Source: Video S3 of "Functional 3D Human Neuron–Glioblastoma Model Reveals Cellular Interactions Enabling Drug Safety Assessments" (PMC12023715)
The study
The authors grow cortical neurons, differentiated from human induced pluripotent stem cells, in a collagen I hydrogel, alone or with a spheroid of GFP-labelled LN229 glioblastoma cells. They examine contacts, secreted proteins and calcium activity, and test the drug temozolomide.

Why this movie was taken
It is an example of live calcium imaging of neurons in the 3D gel, without a described stimulus. Cells were loaded with the calcium indicator Rhod-4 AM (red, brighter when calcium rises) and filmed on a widefield fluorescence microscope at culture days 21–28. Single panel, red channel only. The caption does not say which stem cell line was used, whether glioblastoma cells are also present, or which cell is the neuron meant. Recordings in the study lasted about 2 min; the frame interval and playback speed of this file are not stated. Scale bar 50 µm.

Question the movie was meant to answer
Does the calcium signal of neurons in the 3D gel change over time, and if so, in which cells and with what time course?

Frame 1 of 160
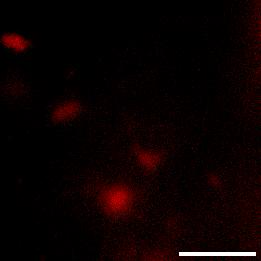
Human cortical neurons derived from stem cells, three to four weeks into culture in a collagen I gel, hold their resting cytosolic calcium near 100 nM by pumping it out of the cell and into the ER. In neurons generally, action potentials open voltage-gated calcium channels and synaptic input can add calcium through NMDA receptors; the soma then shows a fast rise and a slower decay as pumps and exchangers clear the load. Esterases trap Rhod-4 inside any living cell, so the dye reports calcium but not cell identity; glia, progenitors or tumour cells, if present, would load too. With no described stimulus, the recording asks whether these cells generate calcium changes on their own, and whether they do so together.

At the start, a few scattered cell bodies, roughly 15 µm long and 8–15 µm wide, hold measurable dye signal. A rounded soma is brightest; its neighbour is dimmer and angular, with a short tapering extension that is probably the base of a neurite, as expected of a neuron. Two elongated cells lie farther off, and fainter ones probably sit at other depths. The brightness differences cannot yet be read as activity, because dye loading, cell thickness and focus also set them; each cell's own change over time will be the test.

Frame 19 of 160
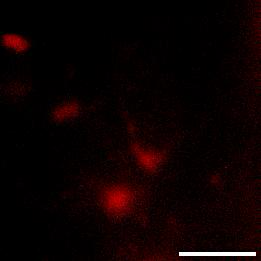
The angular cell is raising its cytosolic calcium while its neighbours stay close to rest. Its Rhod-4 signal is nearly flat up to about frame 13, then climbs through frames 16 and 19 until the soma is nearly half again as bright, and the tapering process rises with it. That process can now be followed, in faint patches, for roughly 30 µm from the soma. It has not grown: calcium entering an existing, thin process has probably lifted its dye signal above background, which strengthens the reading of a neurite. A second faint strand, leaving the soma toward the side of the rounded cell, begins to lift as well.

The rounded soma and the two elongated cells gain only a few percent, so a change in illumination or a general focus shift cannot explain the event, and there is no sign of synchronous firing here. A spontaneous burst of action potentials opening voltage-gated channels would load soma and neurites together, but release from the ER, in a neuron or a glial cell, could do the same. If the 160 frames span about 2 min, this rise has already taken about 4 s, which would suit a train of spikes or store release better than a single spike.

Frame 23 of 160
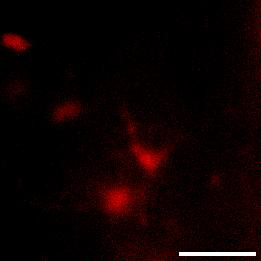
The angular cell is gaining calcium ever faster than it can clear it, and the rise now fills its processes as well as its soma. Its Rhod-4 signal climbs modestly through frames 20–22 and more steeply at frame 23, when the soma reaches the brightness of its rounded neighbour. The long process has become nearly continuous for about 35 µm from the soma, a shorter one stands out on the opposite shoulder, and the strand beside the rounded cell brightens in step. Several processes fit a young multipolar neuron, though a glial cell or progenitor could look similar.

Soma and processes brighten without a visible wave from either end, as expected if spikes invade the whole cell, although a fast ER-driven wave could pass between frames. A climb lasting about ten frames without decay suggests that calcium from repeated spikes is adding up, or that stores are releasing for a long time. The elongated cells stay near rest. The rounded soma is up by about a tenth, but the background around the active cell lifts too, so out-of-focus glow from the active cell probably contributes; only one cell shows a clear event.

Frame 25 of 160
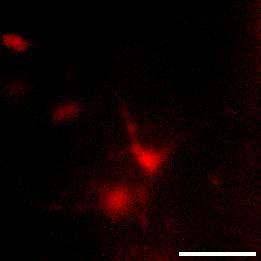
The angular cell's calcium climb has steepened: over frames 24 and 25 its soma gains as much Rhod-4 signal as in the several frames before, and it now outshines the rounded neighbour. Entry or release is therefore outrunning the pumps by a wider margin. Faster spiking would do this, as would calcium-induced release from the ER, where the first calcium opens ryanodine or IP3 receptors; the movie cannot separate them. The soma centre is near the top of the display range, so further rises there may be hidden.

The rise now reveals a wide arbor, without a visible travelling front. The strand that leaves the soma beside the rounded cell can be followed for about 30 µm and brightens in step with the long process, so it is probably a third neurite of the active cell. The shoulder process continues as a faint beaded line for some 50 µm, and another beaded strand emerges beyond the far side of the rounded cell; it could belong to either cell. The elongated cells show no matching rise. The rounded soma is about 12% above its start, a small gain that glow or neurites of the active cell crossing it could explain, so its recruitment is not shown.

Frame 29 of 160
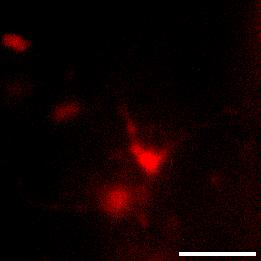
The angular cell is still accumulating calcium in its soma, while its neurites have just crested. From frame 26 to 29, Rhod-4 signal in the soma reaches the top of the display range over a widening area and its unclipped edge keeps brightening. The long process, the shoulder process and the strand beside the rounded cell rise a little further, peak together at about frames 27–28, and level off or begin to dip at frame 29. Thin neurites have much membrane for little cytosol, so pumps there can balance entry early, while the larger soma keeps filling; release from somatic ER could also be adding to the load. In cultured hippocampal neurons, depolarisation likewise gives dendrites a faster and smaller calcium rise than the soma (PMC9795003). Because the soma centre is clipped, its true peak cannot be read.

The strand beside the rounded cell follows the long process closely, which supports its reading as a third neurite, and the beaded strand beyond the rounded cell crests at the same time. The elongated cells remain near rest. The rounded soma is about 13% above its start and has stopped rising, so the clear event is still confined to one cell and its processes.

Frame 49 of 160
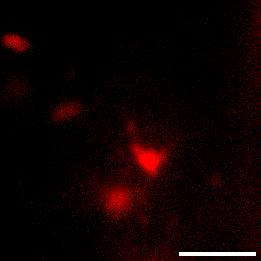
The angular cell keeps loading its soma while its thin neurites begin to clear, and the clearance is interrupted by small returns. Between frames 29 and 49 the unclipped edge of the soma goes on brightening to about frame 44 before slipping back, and the centre stays at the top of the display range. The long process loses about a third of its rise near the soma and more than half at its far end; the beaded strand beyond the rounded cell fades most. The process bases and the shoulder process hold until about frame 45 and then dip.

The fall is not smooth: neurites on different sides of the cell re-brighten together at about frames 34–35 and 42–44, and all dip toward frame 49. The rounded and elongated cells show no matching swings, so focus or illumination is unlikely. Renewed calcium entry with each burst of spikes, against pumps that empty thin neurites faster than a thick soma, would explain both the returns and the order of loss; repeated store release could too. If the file spans about 2 min, the soma has stayed high for roughly 15 s, too long for a single spike. The strand beside the rounded cell shares the returns, which supports it as a neurite of the active cell.

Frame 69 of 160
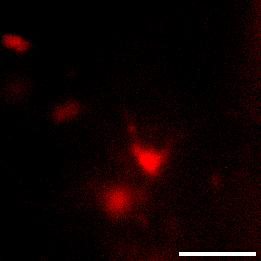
The angular cell holds a high, pulsing calcium level rather than a flat plateau: entry or release returns in bursts against continuing clearance. From frame 49 to 69 its soma centre stays at the top of the display range, but the unclipped soma edge, the process bases, the long process and the strand beside the rounded cell all re-brighten together at about frames 54–55 and again at 64–66, with dips at about 50 and 59–60. The faint beaded strand beyond the rounded cell joins in. After frame 66 everything unclipped turns downward. One patch keeps its place along the long process, probably a thicker or better-focused stretch.

The shared swings across processes on several sides mean one cell-wide drive, most simply repeated bursts of spikes or depolarisations; a cyclic ER release spreading quickly through the cell could look alike. The returns come about every ten frames, or 7–8 s if the file spans about 2 min, close to the mean duration of about 6 s for single transients in older human stem-cell-derived cortical neurons (PMC6937972), so the event may be several transients stacked on one another. The rounded and elongated cells do not pulse with it, so there is still no sign of network recruitment.

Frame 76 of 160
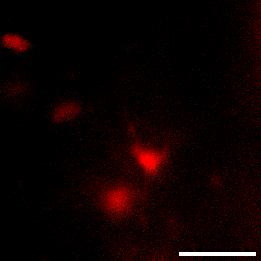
The angular cell has left its plateau for net clearance: its pumps and exchangers now remove more calcium than enters or is released. From frame 69 to 76 the part of the soma at the top of the display range shrinks by about half, and the fall already under way since about frame 67 continues in every unclipped part. The soma edge loses about a quarter of its remaining rise and the process bases about a third; the long process and the strand beside the rounded cell dim with them. No new return interrupts the fall, although the earlier spacing would place one at about frame 74–76, so the repeated drive has probably stopped.

The rounded soma and the elongated cells hold their Rhod-4 signal nearly level, so bleaching or a general focus shift is unlikely. Bursts that cease, or stores that stop releasing, would produce this turn, with dye buffering and mitochondrial release stretching the decay. A fall on this scale already weakens the idea of failing calcium control, since the cell evidently still has working pumps.

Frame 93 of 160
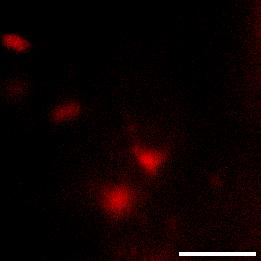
The angular cell goes on clearing its calcium without another return. From frame 76 to 93 its soma dims gradually until none of it sits at the top of the display range, so the decline can be read directly. The process bases dim too. The long process and the strand beside the rounded cell have lost roughly three quarters of their rise by frame 93, but remain above their starting level. The soma still outshines its rounded neighbour, whereas it began dimmer, so it remains above rest.

Plasma-membrane pumps, sodium–calcium exchange and ER uptake are probably all removing calcium now that the bursts or store release have ended. If the file spans about 2 min, this partial fall takes more than 10 s, slow enough to suggest that residual entry, mitochondrial release or dye buffering is stretching it. Single spikes could be missed. Recovery weakens the idea of failing calcium control. The rounded soma stays level, and one elongated cell brightens by about a tenth over frames 80–93, a small step without decay that may be a slight focus or dye change; neither looks like bleaching.

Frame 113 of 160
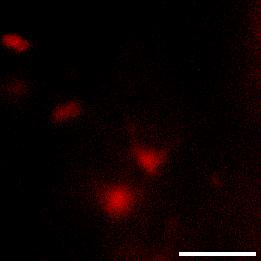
The angular cell is still lowering its calcium, slowly and without a new rise. From frame 93 to 113 its soma dims smoothly by about a fifth, falling level with its rounded neighbour at about frames 98–105 and ending clearly dimmer. It still holds well over a third of its visible rise, so it is on the way to rest but not yet near it. The rounded soma and the elongated cells show no matching fall, so clearance is confined to this cell.

If the file spans about 2 min, the decline since about frame 67 has lasted about 35 s, longer than the visible rise. Pumps and exchangers facing a shrinking load would give such a tail, stretched by dye buffering, mitochondrial release or sparse remaining spikes. So slow a decay does not fit brief firing, but would follow a prolonged series of bursts or store release, including in a glial cell. The long process remains faintly traceable, slightly above its starting level, so it too has not fully emptied.

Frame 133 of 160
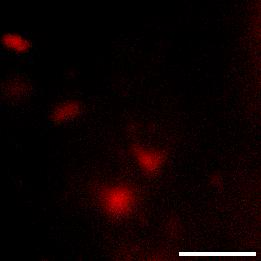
The angular cell is still clearing its calcium load, but more slowly as the load shrinks. Between frames 113 and 133 its soma loses about another eighth of its Rhod-4 signal, at roughly half the pace of the preceding frames, and ends well below its rounded neighbour, restoring the order seen at the start. It has not regained its own baseline: more than a quarter of its visible rise remains.

Slowing is expected when pumps and exchangers work on a shrinking load, because their rate drops as calcium nears its resting level; slow mitochondrial release or sparse spikes could stretch the tail too. The cell keeps its shape and process bases, so this continuing recovery makes failing calcium control or membrane damage unlikely. The long process only flickers a little above its starting level, and neurites on different sides no longer pulse together. No second rise begins, and the rounded and elongated cells show no transient, so there is still no network recruitment.

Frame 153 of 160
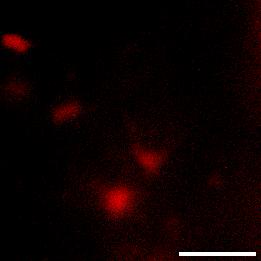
The angular cell is still sliding slowly toward a calcium steady state, with pumps and exchangers only slightly outpacing the remaining entry and leak. From frame 133 to 153 its soma loses a little under a tenth of its Rhod-4 signal, a slow but continuous fall, and about a fifth of its visible rise remains. The process bases keep their shape, while the long process is only intermittently visible near background.

No second rise begins, so whatever drove the pulsing event has not restarted; a refractory period, store refilling or simply a low event rate could explain the quiet, and one event cannot tell these apart. If the file spans about 2 min, rise, pulsing plateau and decay together took well over a minute. That is long for one ordinary neuronal burst, so a series of bursts or repeated store release remains more likely, and a glial or progenitor identity stays open. The rounded soma drifts up by a few percent and one elongated cell steps up slightly early in this interval without falling back; neither is a clear transient, giving no evidence of coordinated network activity.

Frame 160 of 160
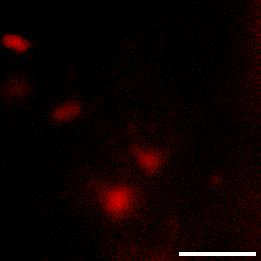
The angular cell ends the recording with most of its calcium load cleared but not fully at its starting level. From frame 153 to 160 its Rhod-4 signal changes little more than the flicker between frames, yet its soma remains about 40% brighter than at the start, which is about a fifth of the visible rise. The other cells end roughly 10–20% brighter than they began, so slow drift may account for part of this excess; the rest is probably residual calcium or a slowly releasing store. The last few frames are too short to prove a steady state.

Over the whole movie, calcium changes without a described stimulus, but clearly in only one cell: it rises over about fifteen frames in soma and branching processes together, pulses about every ten frames on a plateau whose somatic top is clipped, then decays slowly. The rounded and elongated cells never show a clear transient, so they may be silent, weakly active below detection, or not neurons. The branched arbor, the cell-wide pulses and the recovery fit a living neuron firing repeated bursts, yet cyclic store release in a glial cell or progenitor remains possible. Blocking spikes with tetrodotoxin, or staining for neuronal markers afterwards, would help decide.

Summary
Cells keep cytosolic calcium low by pumping it out and into the ER. In neurons, spikes and synaptic input let it in, and the ER can release it. Rhod-4 reports the balance in any loaded cell, so it does not prove neuronal identity. Here one angular cell goes through a single long, pulsing calcium event that lights up its branching processes. Its signal is flat to about frame 13, climbs in soma and processes together, and steepens by frame 25. The neurites crest at frames 27–28; the soma reaches the display limit and its edge goes on rising to about frame 44. All unclipped parts then re-brighten together about every ten frames, near 35, 43, 54 and 65. Clearance runs from about frame 67, the thinnest processes having emptied first, and slows without ending. At frame 160 the soma is still about 40% above its start, a fifth of its visible rise, part of which may be drift. If the file spans about 2 min, the rise in the neurites took roughly 10 s, the pulsing plateau 30 s, and the fall fills the last 70 s. Repeated bursts of spikes probably drove it, but cyclic store release fits too. The large recovery makes membrane damage unlikely.

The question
The movie answers it partly. Calcium does change over time without a described stimulus, clearly in one cell: low at frame 1, high in soma and processes at frame 25, clipped in the soma at frame 69, partly recovered at frame 113 and lower but still raised at frame 160. The rounded and elongated cells show only slow gains of about 10–20% over the whole movie and no transient that falls again, so there is no evidence of network synchrony. The companion recording of glioblastoma cells, by contrast, shows many neighbours rising one after another. The true somatic peak is hidden by clipping, and absolute times are uncertain because the frame interval is unknown. The pulses give a spacing in frames, not a firing rate. The movie does not show that the active cell is a neuron, or that spikes caused the rise.

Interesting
1. The plateau is built from repeated pulses. Soma edge, long process and the strand on the opposite side swing together through frames 33–72 and lose this link after frame 100, while other cells do not swing. I am confident of the pulses, less of the cause. If the file spans about 2 min they are 7–8 s apart, close to the mean duration of about 6 s for single transients in older human stem-cell-derived cortical neurons, which tetrodotoxin suppressed (PMC6937972). Faster unclipped imaging with tetrodotoxin, then with ER store depletion, would separate spiking from store cycling.

2. Clearance follows distance and thickness: the far end of the long process has lost half its rise by about frame 48, its middle by about 71, its base by about 75 and the soma edge by about 84. Thin neurites may clear calcium sooner, or somatic stores may sustain the soma. I am confident of the order, not the cause. Line scans with and without store depletion would test it.

3. The rounded soma gains about 13% over frames 14–27, in time with its active neighbour, but does not fall back with it, and a beaded strand emerging on its far side follows the same rise before fading quickly. Glow and crossing neurites could explain part of the gain; weak coupling or a slow change of its own could explain why it persists. My confidence in coupling is low. Dye-filling the active cell, then blocking synapses or gap junctions, would help.

